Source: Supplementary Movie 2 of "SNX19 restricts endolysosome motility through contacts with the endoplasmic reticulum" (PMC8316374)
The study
The authors express tagged or mutant forms of SNX19, a protein with two predicted N-terminal transmembrane domains and PXA, PX and PXC domains, in cultured human cells, and use live imaging to examine where it sits relative to the endoplasmic reticulum (ER) and endolysosomes.

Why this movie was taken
It is part of the tests of SNX19 domain deletions and of the ER protein VAP-A, a known tethering protein at some ER contact sites. A human osteosarcoma U-2 OS cell was co-transfected with SNX19ΔPXA-GFP (SNX19 lacking its PXA domain; green), LAMP1-RFP (endolysosome marker; red) and VAP-A-Halo (labelled with Janelia Fluor 646; blue). Four panels, left to right: the three channels singly in greyscale, in that order, then the colour merge with a clock. Live confocal imaging, one image every 2.6 s; the clock runs from 0.0 to 46.8 s. A yellow arrow, seen in some frames, marks a site chosen by the authors. The stated scale bar is 10 µm, but none is evident in the frames checked.

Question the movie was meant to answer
How are the SNX19 mutant, LAMP1 and VAP-A signals distributed relative to one another over time, including at the arrowed site?

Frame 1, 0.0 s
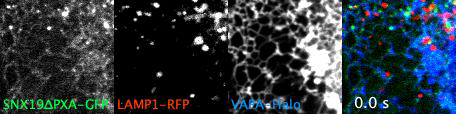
The ER of this U-2 OS cell forms a continuous membrane network through which endolysosomes, the acidic degradative organelles, must travel, usually on microtubules driven by kinesin and dynein. In other work, the two organelles meet at contact sites, where proteins bridge the narrow gap without membrane fusion. ER-anchored VAP-A tethers by binding FFAT-type motifs in partner proteins, and PX domains often recognise endosomal phosphoinositides. SNX19 could therefore sit in the ER through its transmembrane segments and reach an endolysosome with its PX domain. Removing PXA tests whether that domain is needed for its placement.

At the start, VAP-A outlines a well-formed network of tubules joined at three-way junctions, merging into dense ER that is probably nearer the cell centre. LAMP1 marks compact endolysosomes, crowded near part of this dense ER and sparse among the peripheral tubules. SNX19ΔPXA shows a weak mesh partly following the VAP-A tubules, suggesting that some mutant remains in the ER, plus bright puncta. A few puncta lie beside or partly over LAMP1 organelles, but others stand apart, and several LAMP1 organelles lack an obvious punctum. One frame cannot separate lasting attachment from chance proximity, especially where ER fills the area; shared movement over time would be stronger evidence.

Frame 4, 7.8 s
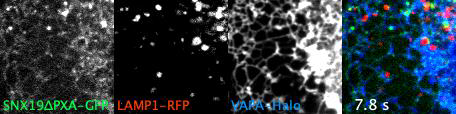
The ER keeps remodelling around endolysosomes that mostly hold position, so proximity is now lasting for some of them. VAP-A shows a straight tubule becoming clearer across the mid-network and some meshes opening near the dense ER, while a three-way junction persists. Such rapid change is typical of ER tubules pulled by motors or microtubule tips, although the driver is not seen here. The large LAMP1 pair beside the dense ER barely moves, while an elongated LAMP1 structure nearby changes orientation and shrinks, probably a tubule or an organelle in motion.

SNX19ΔPXA gives a clearer but incomplete ring at 5.2 and 7.8 s around the larger organelle of that pair: it is strong on the side facing the crowded endolysosomes and no brighter than its surroundings on the side facing the open network. The mutant is therefore already concentrated on one side. VAP-A also surrounds this organelle and dims inside it, so the mutant may lie in ER wrapped around it or on the endolysosome membrane; this resolution cannot decide. Elsewhere, a stable mutant punctum without LAMP1 coincides with a locally bright VAP-A patch, and another stays put with neither marker strongly enriched. Mutant clusters therefore do not always require an adjoining LAMP1 organelle.

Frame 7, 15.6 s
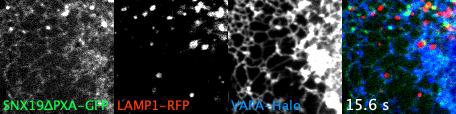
One endolysosome now makes a directed run, while the mutant clusters stay where they were. A LAMP1 organelle from the peripheral group advances toward the dense ER in every frame, fastest between 10.4 and 13.0 s, when it covers about two widths of the large endolysosome. Such a run suggests motor transport, perhaps by dynein if the dense ER lies near the cell centre. No bright SNX19ΔPXA punctum travels with it. It passes the isolated mutant punctum with a gap of several punctum radii at least in view, too far for contact, so the punctum's stillness says only that it is anchored on something else, possibly the ER, where VAP-A is locally bright.

The larger organelle beside the dense ER has begun to creep away from its neighbour toward the open network, by about half its width between 7.8 and 15.6 s, while the neighbour stays put. SNX19ΔPXA creeps with it and keeps its brightness on the side being left, but is lost from the remaining flank, so the incomplete ring narrows to a one-sided arc. Some association therefore lasts through slow movement. VAP-A tubules keep rearranging: the straight mid-network tubule loses its clear line, and a thin straight tubule spans a mesh below the persistent junction.

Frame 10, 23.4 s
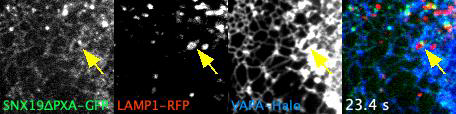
The arrowed endolysosome, the larger of the pair beside the dense ER, keeps SNX19ΔPXA at its margin, which strengthens the case for lasting association. The mutant signal is spread along the margin at 18.2 s, then more concentrated in one spot by 23.4 s, as it and the organelle creep the same way, still away from the stationary neighbour. Losing PXA therefore does not abolish proximity, but such a small shared movement is weak evidence for a tether. VAP-A surrounds the organelle and dims within its outline, so ER borders it on most sides, but the ER is too dense here to single out one contact.

LAMP1 also extends from the same side as a narrow projection at 20.8 s and a small lobe at 23.4 s. This could be a forming tubule, or a small neighbour docking; no separation or fusion is seen. A much fainter LAMP1 line lies on the opposite side, toward the open network, and may be a fine tubule.

The running endolysosome probably continues inward until 20.8 s, then dims and slows, perhaps leaving focus. The isolated mutant punctum barely moves, while nearby ER tubules rearrange, so its anchor tolerates local remodelling.

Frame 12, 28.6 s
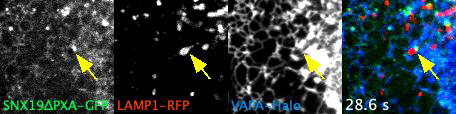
The arrowed endolysosome now moves away from the dense ER and its SNX19ΔPXA punctum moves with it, the strongest evidence yet for physical association despite loss of PXA. They shift the same way at both 26.0 and 28.6 s, by roughly the organelle's own length in total, while the neighbouring endolysosome and the isolated mutant puncta stay put. Whole-cell drift therefore cannot explain the movement; motor pulling probably does.

The LAMP1 projection persists and trails toward the side being left, which favours a membrane tubule over the docking neighbour considered earlier. The mutant punctum stays near its base. The endolysosome may be stretching because its rear is held back, perhaps at an ER contact, but a tubule dragged through cytoplasm could look similar.

VAP-A remains dense beside the punctum, so the mutant could sit in ER moving along with the organelle or on the endolysosome itself. Nearby meshes widen as fine tubules disappear, without evident effect on the pairing.

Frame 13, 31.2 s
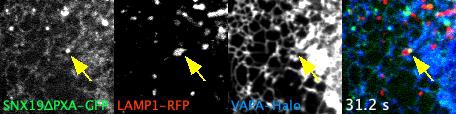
The arrowed endolysosome keeps travelling away from the dense ER and takes its SNX19ΔPXA punctum along, so the pairing has now lasted through a third successive step. Both shift by most of the organelle's width in 2.6 s, while the neighbouring endolysosome and the isolated mutant puncta hold their places. Chance proximity is now unlikely, and in this case attachment does not need PXA.

The LAMP1 projection becomes slightly shorter and blunter, and its tip advances with the body. This weakens the earlier idea that the rear is held at a fixed ER site. The projection is more likely trailing and being drawn in, or its hold has been released. The mutant punctum, now brighter and more compact, overlaps the projection's base, perhaps a local membrane domain.

VAP-A tubules still adjoin the pair as it enters more open network. ER could therefore be moving with the endolysosome, but a punctum on the organelle membrane itself would look the same.

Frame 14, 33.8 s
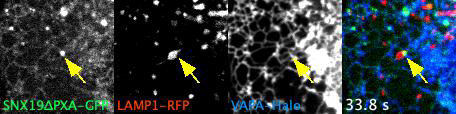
The arrowed endolysosome makes its fastest step away from the dense ER, now with a thin LAMP1 process reaching ahead of it, while its SNX19ΔPXA punctum follows at the rear margin. A fine leading tubule is what motors pulling membrane along a microtubule would produce, though only a faint trace lay ahead at 31.2 s, and the body might instead be catching up with a separate thin tubule. Behind, the LAMP1 projection is thin but reaches at least as far from the body as at 31.2 s, and the body is somewhat fuller but no rounder. Steady drawing-in of the projection is therefore not supported; membrane drawn out at both ends would fit the faster pull.

The mutant punctum stays by the base of this rear projection through a fourth step, while the neighbouring endolysosome and isolated puncta barely move. It thus keeps its place on the organelle as the shape changes, suggesting attachment to a particular membrane region.

A VAP-A strand now meets the organelle at the mutant punctum, where ER was weaker one step earlier, while a fine tubule crossing the mesh ahead is no longer clear. ER may be drawn along with the punctum, or the pair may have reached a tubule that formed there independently.

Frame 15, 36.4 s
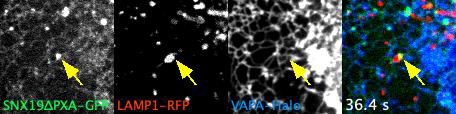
The arrowed endolysosome advances for a fifth step and closes in on its thin leading LAMP1 process. The body moves by a little over half its width, while the tip of the process shifts partly sideways and gains little ground, so the visible process becomes shorter and fainter. This favours a tubule being taken up into the body, or the body catching up with a separate tubule on the same track, over a tip still being pulled outward. Loss of focus could also shorten it.

The rear stub is slightly shorter than at 33.8 s and moves with the body, so nothing appears to hold the rear in place. SNX19ΔPXA remains at the base of this stub and shifts by nearly the same amount, which strengthens the case for attachment at one region of the organelle without PXA. Its signal above the local background is now about twice that at 23.4 s, so mutant may be gathering there, although better focus could contribute. The isolated mutant puncta again stay put. A VAP-A tubule lies at the mutant punctum, where VAP-A was much weaker one step earlier. ER therefore accompanies the spot, whether pulled along or rearranged into its path.

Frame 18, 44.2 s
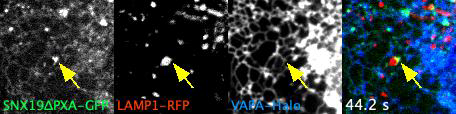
The arrowed endolysosome stalls and then resumes its run, keeping SNX19ΔPXA at its rear margin throughout. It makes no forward progress to 39.0 s and little by 41.6 s, then moves about a third of its width by 44.2 s; the mutant punctum pauses and restarts with it, while the isolated puncta stay put. Sharing a stall and restart further supports physical attachment without PXA. The spot also keeps its offset during the stall, so it does not trail merely because the markers are imaged at slightly different moments.

The leading LAMP1 process fades to a faint speck at 39.0 s, reappears at 41.6 s as the body tapers into it, and is largely gone as the body rounds up. That taper favours a tubule continuous with the organelle over a separate one ahead, probably under intermittent motor pulling.

The rear stub is already lost at 39.0 s, yet the mutant signal, dimmer and elongated at 41.6 s, remains on that side, so it does not need a visible stub. In all three images VAP-A is stronger at the mutant punctum than elsewhere along the organelle's margin, as a tubule touching that side. It is no brighter than ordinary tubules, so ER is present without evident VAP-A enrichment. A persistent ER contact is therefore plausible, but the membrane holding the cluster remains unresolved.

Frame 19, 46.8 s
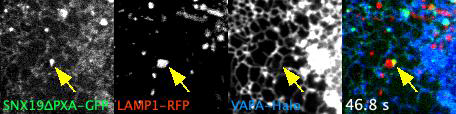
The arrowed endolysosome speeds up again after its stall, moving about half its width away from the dense ER, and SNX19ΔPXA follows in the same direction by nearly the same distance. The isolated mutant puncta stay put, so the pairing lasts to the end of the movie. The body loses the last of its forward taper and becomes broader and blunter without a new leading process, so continued movement does not need a visible tubule. The mutant spot still occupies the rear margin, which fits a stable membrane domain or contact patch.

A small LAMP1 organelle nearby probably moves as well, while another disappears, perhaps leaving focus; neither carries an obvious mutant punctum.

For this organelle, sustained association does not require PXA. VAP-A at the mutant spot is weaker than during the stall, although a faint tubule still runs along that side. The ER has thus bordered the spot over several steps, which is compatible with a travelling or continually remade contact. The movie does not prove a tether or show whether PXA loss alters attachment.

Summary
In this U-2 OS cell, endolysosomes move through a VAP-A-labelled ER network that remodels within seconds. SNX19ΔPXA shows a weak ER-like mesh plus bright puncta, some beside LAMP1 organelles and others alone. The larger endolysosome beside the dense ER carries an incomplete, one-sided mutant ring at 5.2–7.8 s. It creeps by nearly its own width up to 23.4 s while its neighbour stays put, and the ring narrows to a spot on the side being left. Meanwhile another endolysosome runs inward without a bright punctum. From 26.0 s the first endolysosome runs from the dense ER, probably pulled by motors, covering about four of its widths by 46.8 s with the spot at its rear. The spot roughly doubles in signal between 23.4 and 36.4 s. The organelle carries a rear LAMP1 projection, lost by 39.0 s, and a leading process that is clearest at 33.8 s. It stalls at about 39.0–41.6 s, then resumes. Isolated mutant puncta stay nearly fixed throughout.

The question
Partly answered. SNX19ΔPXA and LAMP1 stay adjacent and partly overlapping at the arrowed site: they travel together from 26.0 to 46.8 s and share a stall and restart. Lasting association therefore does not require PXA here, although any full-length SNX19 in the cell could contribute. Elsewhere, many LAMP1 organelles lack bright mutant puncta, and some puncta lack LAMP1. VAP-A marks ER beside the spot through most of the run, and at 39.0–44.2 s it is stronger there than elsewhere on the organelle's margin, yet no brighter than ordinary tubules. This fits ER contact without VAP-A enrichment, which is how the authors describe this mutant in the movie's legend; light microscopy alone cannot show tethering. Full-length SNX19 is absent from this movie. In the companion movie a full-length SNX19 punctum also travels with a LAMP1 organelle, keeping a nearly constant offset, so joint travel is not peculiar to the mutant. Without matched counts, any effect of losing PXA on attachment or motility cannot be judged.

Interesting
1. The mutant signal is one-sided before the run, narrows from an incomplete ring to a spot, then keeps to the rear and brightens. It could mark a membrane domain or a contact that concentrates at the trailing side. The sequence is fairly clear in this one organelle, but focus changes could contribute. SNX19's PX domain binds PI3P in other work (PMC8864675), so fast volumetric super-resolution imaging with a PI3P probe, plus correlative electron microscopy, would help distinguish these.

2. An ER tubule repeatedly lies at the mutant spot, including at places where VAP-A was weaker moments earlier. The ER may be dragged by the endolysosome, or the organelle may slide along a remodelling network. Confidence is moderate, because tubules are common here. Faster imaging with a second ER marker, and a mutant lacking the transmembrane segments, would test it. The fixed puncta, one over a bright VAP-A patch, remain unidentified; lipid droplet and early endosome markers would help.

3. The endolysosome's leading LAMP1 process comes and goes around the stall, the body tapers into it at 41.6 s, and a very faint line may lie ahead from about 15.6 s, before the run. This may reflect intermittent kinesin pulling; Arl8 and SKIP link lysosomes to kinesin-1 in other work (PMC3240744). Confidence is moderate at best because focus or a separate tubule could mimic it. Labelling microtubules and acutely blocking kinesin-1 or Arl8-dependent recruitment, with faster imaging, would test it.

